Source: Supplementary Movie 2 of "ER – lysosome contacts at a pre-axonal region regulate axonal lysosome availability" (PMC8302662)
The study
The authors use cultured rat hippocampal neurons to ask how the shape and position of the endoplasmic reticulum (ER) relate to the organisation and transport of lysosomes in the cell body and axon. They alter ER-shaping proteins with shRNAs and image living cells.

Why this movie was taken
RTN4 and DP1 are proteins known to shape ER tubules. The movie compares a control neuron (top row) with one expressing shRNAs against RTN4 and DP1 (bottom row). Green is Sec61β, a general ER marker. Magenta is neurofascin (NF), which marks the axon initial segment and so identifies the axon. The fill, a fluorescent protein that shows the whole cell outline, is drawn dark on white. Left panels show all three, middle panels show ER and NF. The strips at right enlarge the stretch from soma to axon, with the fill (upper strip) and without it (lower strip); NF is not shown in the lower strips throughout. Blue arrows point to the axon. Scale bars 5 µm. No clock is printed, and the frame interval is not stated for this movie.

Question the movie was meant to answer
What do the form, distribution and movement of the ER look like in the soma and the start of the axon, with and without RTN4 and DP1 knockdown?

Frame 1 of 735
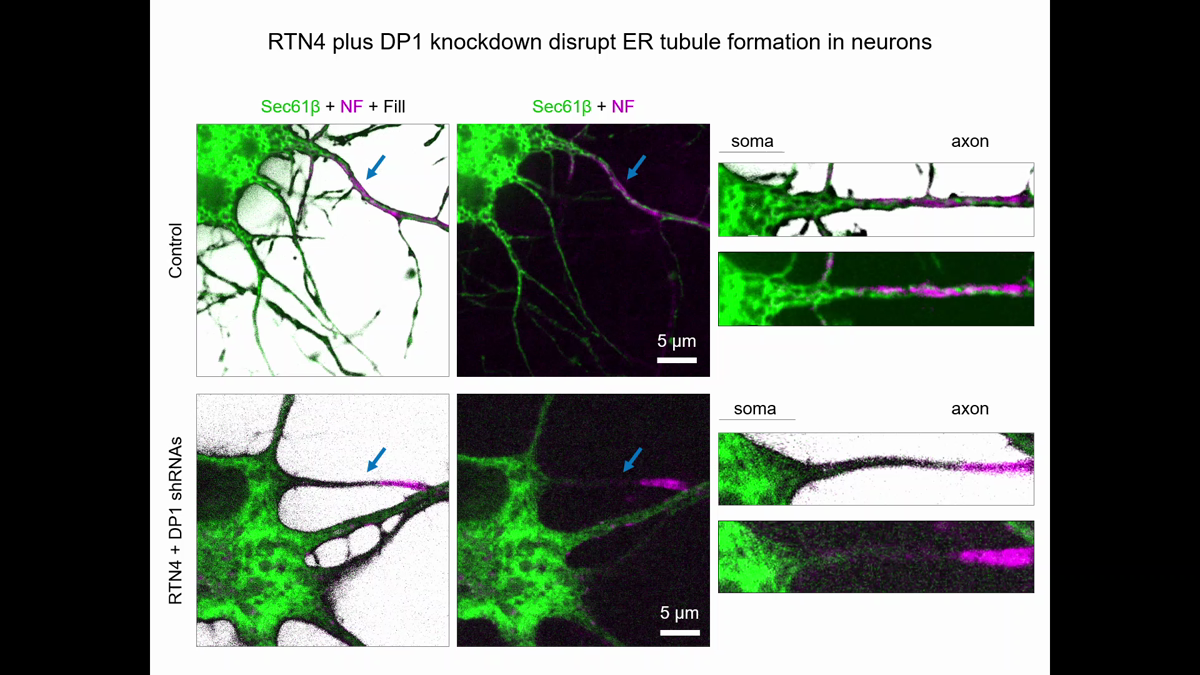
The neuron's ER is one continuous membrane system, mixing flat sheets and tubules in the soma and sending narrow tubules along dendrites and axon. From other work, RTN4 and DP1 insert hairpins into the cytosolic face of the membrane and stabilise its high curvature; without them, axonal ER is drastically reduced and somatodendritic ER shifts toward sheets (PMC11338522). The axon, which normally holds only a few long, narrow tubules and no sheets (PMC11338522), should therefore be especially sensitive, and the knockdown tests this.

In the control neuron, Sec61β outlines a somatic network that opens into a visible mesh near the axon base, and fine ER strands continue from there through the neurofascin-marked initial segment. ER also runs far into the dendrites.

The knockdown neuron holds its ER mostly in the soma, as broad, poorly resolved fields broken by rounded gaps, probably other organelles that exclude ER. A thick neighbouring process, probably a dendrite, still contains Sec61β, yet the axon carries only a faint trace that leaves the soma and is lost before the initial segment. The fill shows that this axon is intact, so ER is depleted from a continuous process. The noisier image could hide very thin tubules, and a single frame cannot show whether ER fails to enter or enters and retracts.

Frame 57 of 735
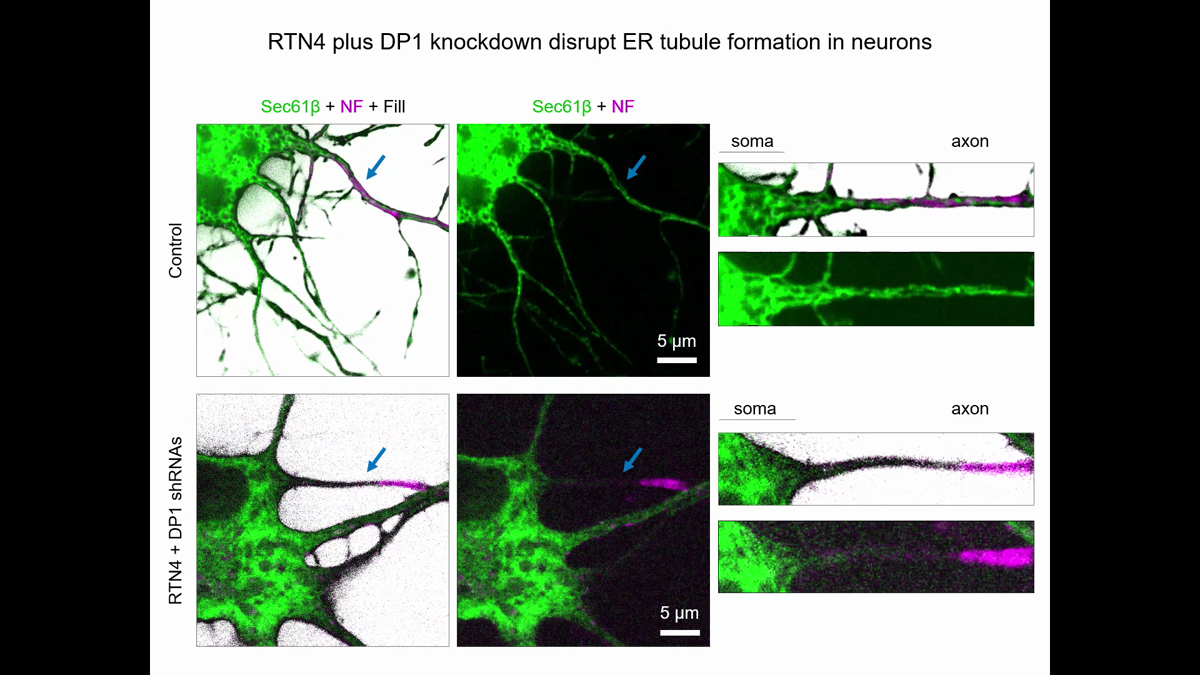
The control axon carries ER without a visible break from its base through the initial segment. Neurofascin is no longer displayed over this cell's ER view, which is a change of display and not a loss of the segment; the composite panel still marks it. With the overlay gone, Sec61β shows a mesh at the axon base drawing out into two or more fine, roughly parallel strands, which run close together along the shaft and continue past a branch point. Strands this narrow are what curvature-stabilising proteins would be expected to support, probably with microtubules helping to extend and align them.

Both neurons have been held as stills up to now, and only here does the control view change. The loops at the axon base differ slightly in outline from before, but the display changed with them and the layout is nearly the same, so no remodelling can be called yet.

The knockdown neuron's ER still fills the soma and its axon remains nearly empty of it, but because its panels are the same held image they carry no information about ER entry or retraction.

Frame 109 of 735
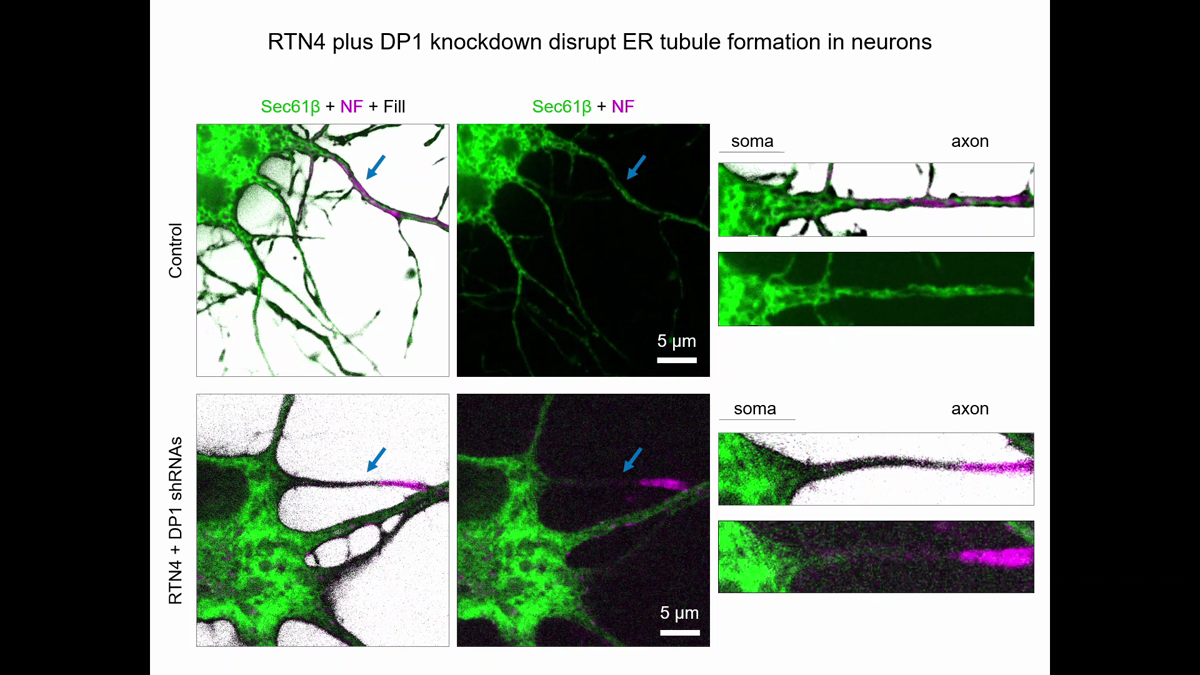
The control neuron keeps remodelling its ER tubules while holding the network continuous from soma into axon. The mesh where the soma narrows into the axon changes over successive frames as its Sec61β loops open, narrow and shift outline, which now shows remodelling that could not be called earlier. Along the shaft, strands that ran apart lie closer in places and their brighter stretches redistribute, yet no lasting gap opens. Tubules probably slide, fuse and extend along microtubules, as in other cells, though individual events are not resolved here. Sec61β also dims across soma, dendrites and axon together, by about a quarter in the axon and fastest at the start, which suggests photobleaching more than ER withdrawal.

The knockdown axon still looks nearly empty of ER. Even this neuron's image grain is unchanged and neurofascin remains displayed, so its panels are a held still and say nothing about its dynamics.

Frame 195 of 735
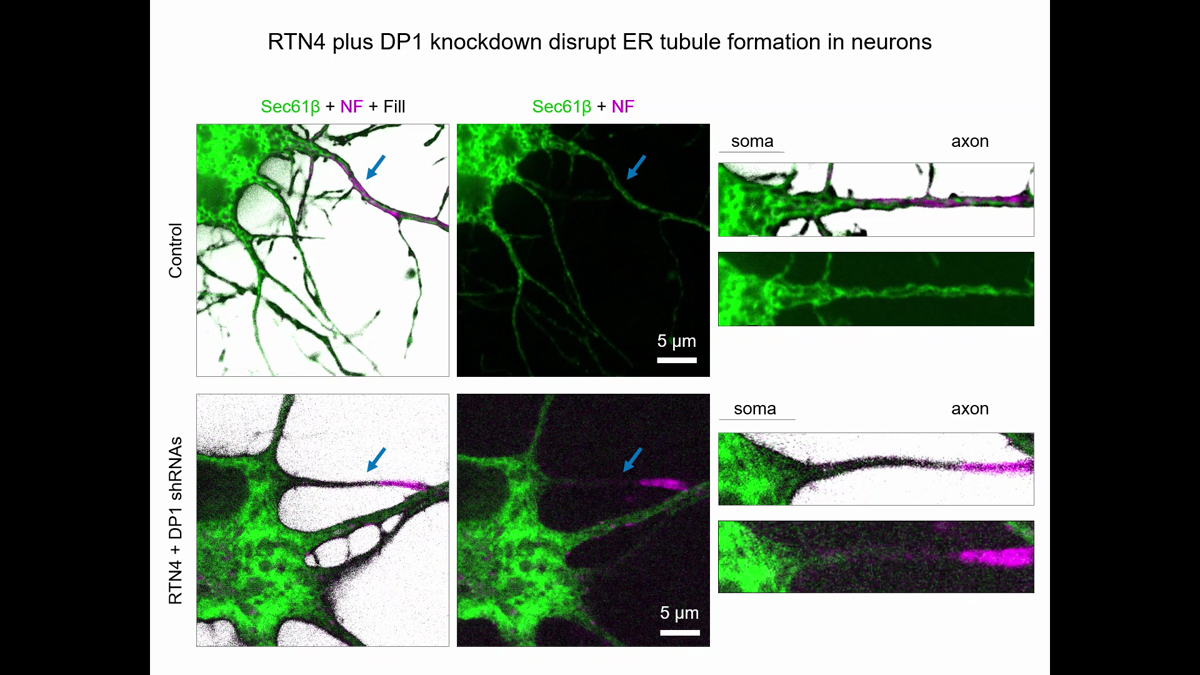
The control neuron keeps its axonal ER in a dynamic steady state, with tubules changing arrangement while the pathway from soma to axon stays open. At the axon base, Sec61β-marked loops reshape between successive frames, and by now the mesh narrows through a bright point, probably a junction or overlapping tubules. Beyond it, strands that were partly merged are separated in places by slender gaps, then meet again, with no lasting break along the shaft. Sliding, fusion or sideways movement of tubules could all produce this, and a small focus shift may add to it; the frames do not separate these. There is no clear net advance or withdrawal of ER. Having several strands probably lets the axon keep membrane continuity while individual tubules rearrange.

The knockdown axon remains nearly empty of ER, but its panels still appear to be a held image, so they add no evidence about whether tubules fail to form, enter or persist.

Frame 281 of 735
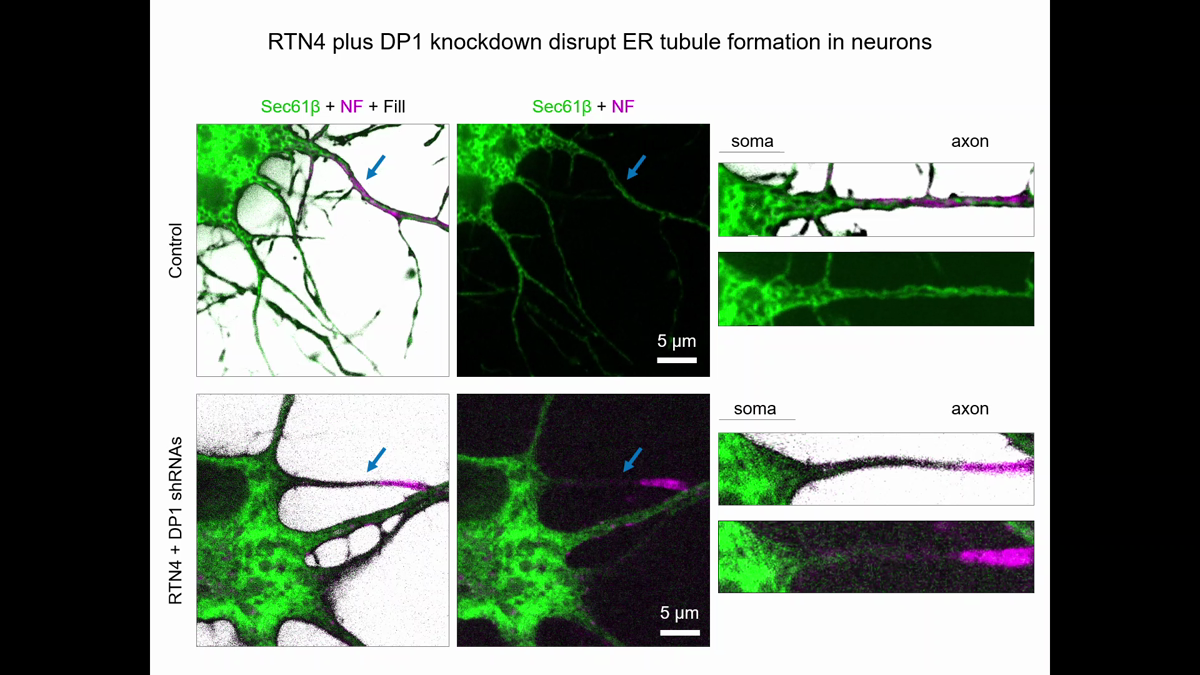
The control neuron rearranges how its axonal ER tubules are bundled, while membrane still runs from the soma through the initial segment. Sec61β strands that were separated by slender gaps along the proximal shaft now lie close enough to look almost like one, whereas farther along they still part and rejoin. This shift, with no lasting break, suggests tubules moving sideways or zipping together and apart, probably guided by microtubules and the membrane contacts between them; fusion cannot be told from close apposition at this resolution. Loops at the axon base also keep changing outline, while a rounded ER-poor area in the nearby soma persists, probably a larger organelle that the network wraps around. The fine somatic network around it is not fixed either, so axon and soma both remodel within a broader layout that lasts.

The knockdown neuron's panels show no detectable change and still look like a held image, so they support ER depletion from the axon but not its cause.

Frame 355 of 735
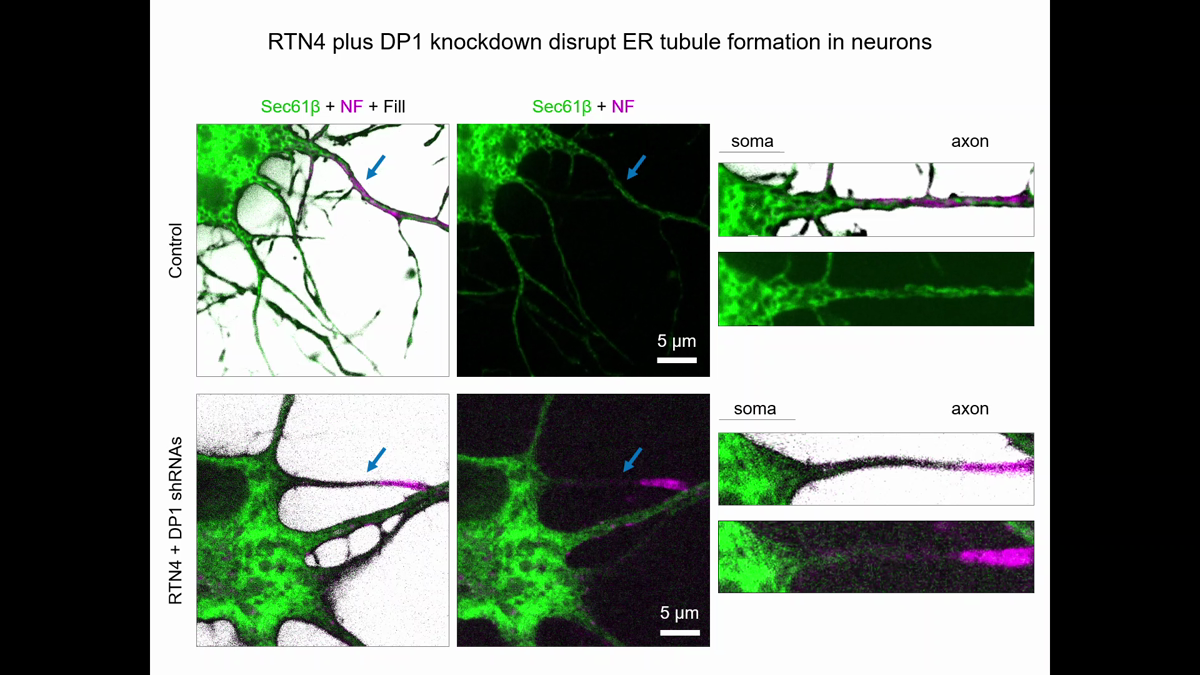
The control neuron keeps reshuffling its axonal ER locally, while the places where the network branches stay put. At the axon base, Sec61β-marked loops again change outline. Along the initial segment, strands that had drawn close part around slender gaps in mid-shaft, then lie closer again and look like a chain of small openings by the end. Because these changes go back and forth, they fit reversible sideways movement or re-zipping of tubules better than net growth or withdrawal, although small focus shifts could contribute.

ER strands entering the thin side processes near the axon base persist throughout, so the network probably has stable attachment or junction points between which tubules can move. Microtubules or contacts with the plasma membrane could provide that anchoring, but neither is labelled here.

The knockdown panels still show no detectable change, so the ER-poor axon remains a snapshot with no information on dynamics.

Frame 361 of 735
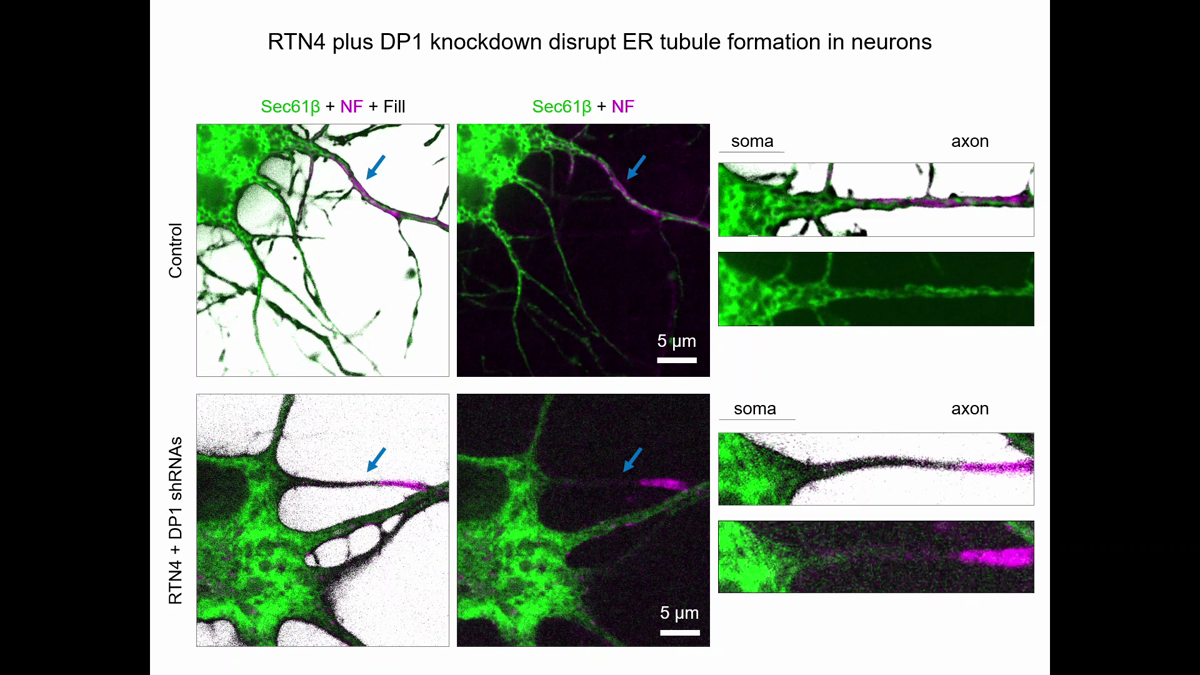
The control neuron shows no new ER behaviour here. Its ER–neurofascin view has abruptly regained both the neurofascin overlay and stronger Sec61β signal across soma and dendrites, within a few frames and without the membrane visibly flowing in from anywhere. Real ER growth would not brighten all compartments at once, and this view now matches the first still. The enlarged ER strip instead stays on the dim, latest arrangement of loops and strands. So this cell's recording has ended, and the brightness difference between the two views is the dimming it accumulated, probably photobleaching.

The restored marker does help with anatomy: Sec61β strands run through the neurofascin-rich stretch and past a branch point, beyond which neurofascin still marks the shaft, so tubular ER occupies the initial segment in this cell. Neurofascin also marks a short process beside the axon base, whose identity is unclear.

The knockdown panels are unchanged and still look held, leaving the ER-poor axon as a snapshot.

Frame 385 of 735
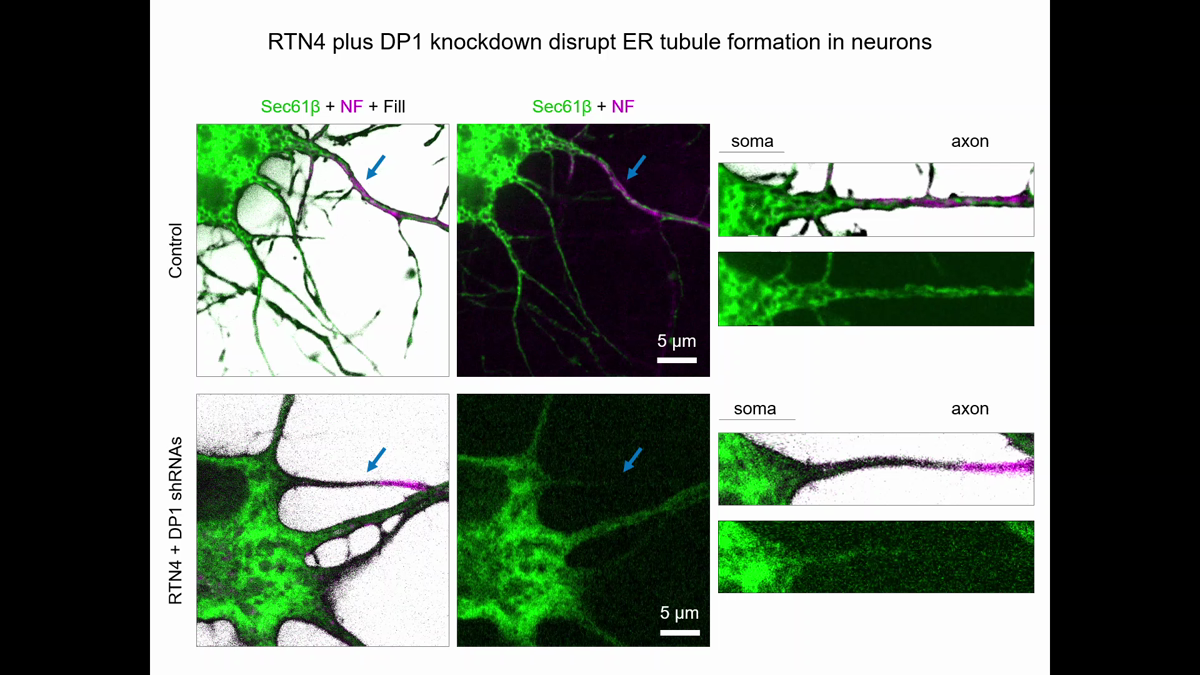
The knockdown neuron keeps its ER concentrated in the soma and thicker processes, but a thin extension of it does enter the axon. Its ER view has just become live, since the image grain now changes and neurofascin is no longer overlaid; the composite still marks the initial segment. Sec61β alone shows a faint, narrow tongue leaving the soma and running about 8 µm, some two-thirds of the way to the neurofascin-rich stretch, before it fades into noise. It lacks the parallel strands and basal mesh of the control axon. Without RTN4 and DP1, narrow tubules may form or persist poorly, so that the axon holds a short, thin remnant where it would hold a continuous bundle; sparser tubules beyond it could be lost in the noise. Only the first live moments have passed, so no entry or retraction can be called yet.

The control panels are all held now, the overview at its first still and the enlarged ER strip at its last live arrangement, so the two rows no longer show matching times.

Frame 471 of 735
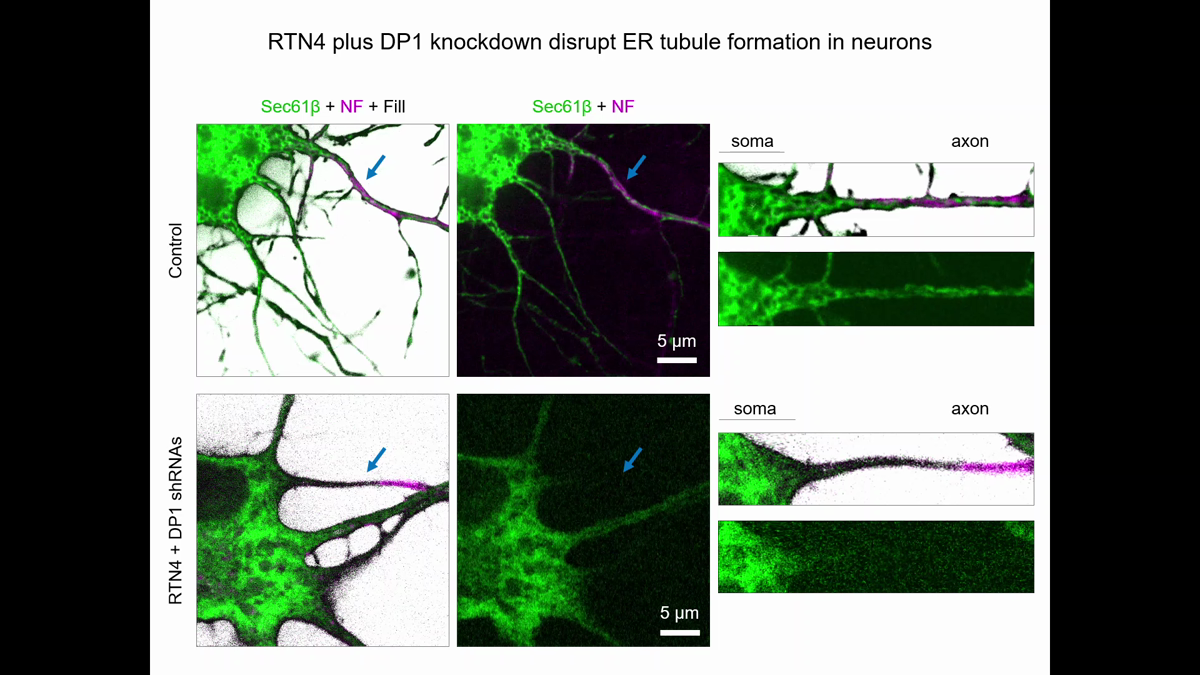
The knockdown neuron loses part of the little ER its axon had. The faint Sec61β tongue that reached about two-thirds of the way to the initial segment first holds, then from about frame 415 its outer half fades to roughly half its strength, while the part next to the soma fades later and less. Over the same period the thick dendrite keeps more than nine-tenths of its signal and the soma nearly nine-tenths, so photobleaching alone does not account for it. The order, outer part first, fits a thin tubule withdrawing toward the soma or thinning and breaking down, although a slight local change in the axon's focus could contribute. In other work, loss of RTN4 and DP1 is described as retracting axonal ER into the somatodendritic domain (PMC11338522). No strand grows toward the initial segment at any time.

The somatic ER is not frozen. The rounded ER-poor gaps change outline and spacing modestly while the broad fields around them stay in place, probably as membrane shifts around organelles. The dendrite keeps its ER, so export into processes is not blocked altogether. A narrow axon probably depends more on tubules stabilised by RTN4 and DP1, whereas a wider dendrite can hold other ER forms.

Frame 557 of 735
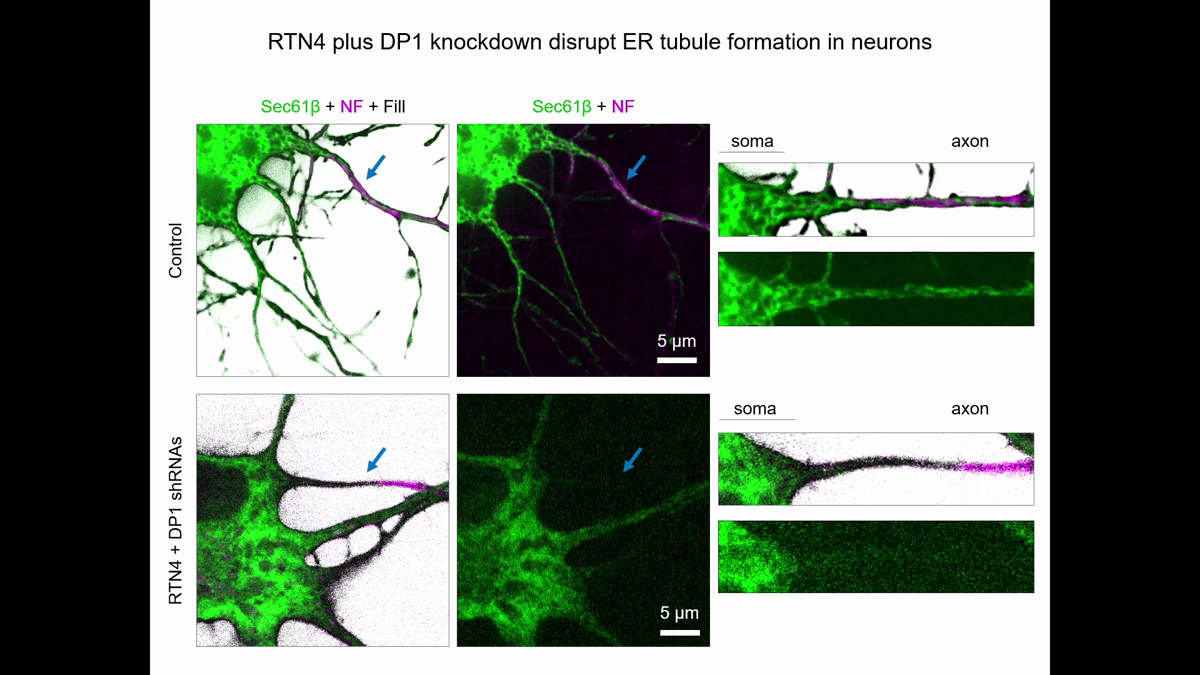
The knockdown neuron still does not build an ER path to its initial segment, even as membrane in the soma keeps moving. The ER-poor gaps among the broad somatic fields change from mostly rounded to more irregular outlines, and the Sec61β-rich bands between them shift and thin in places. Because the fields themselves stay put, this looks like local reshaping around organelles, probably including lysosomes, which are not labelled here. The loss of RTN4 and DP1 has therefore not immobilised the ER.

In the axon, a faint Sec61β stub a few micrometres long persists next to the soma, hard to see in any one frame, while the stretch beyond it stays at about half its early level and does not refill. The earlier loss is thus not a brief fluctuation that the cell reverses. The thick dendrite keeps continuous Sec61β, with brighter streaks that come and go, too noisy to identify as tubules. The soma continues to dim slowly and the dendrite barely does, again fitting photobleaching. The remaining stub shows that ER can enter the axon base, so the limit probably lies in extending or keeping tubules farther out, though this cannot separate failed extension from rapid collapse. The control panels remain held.

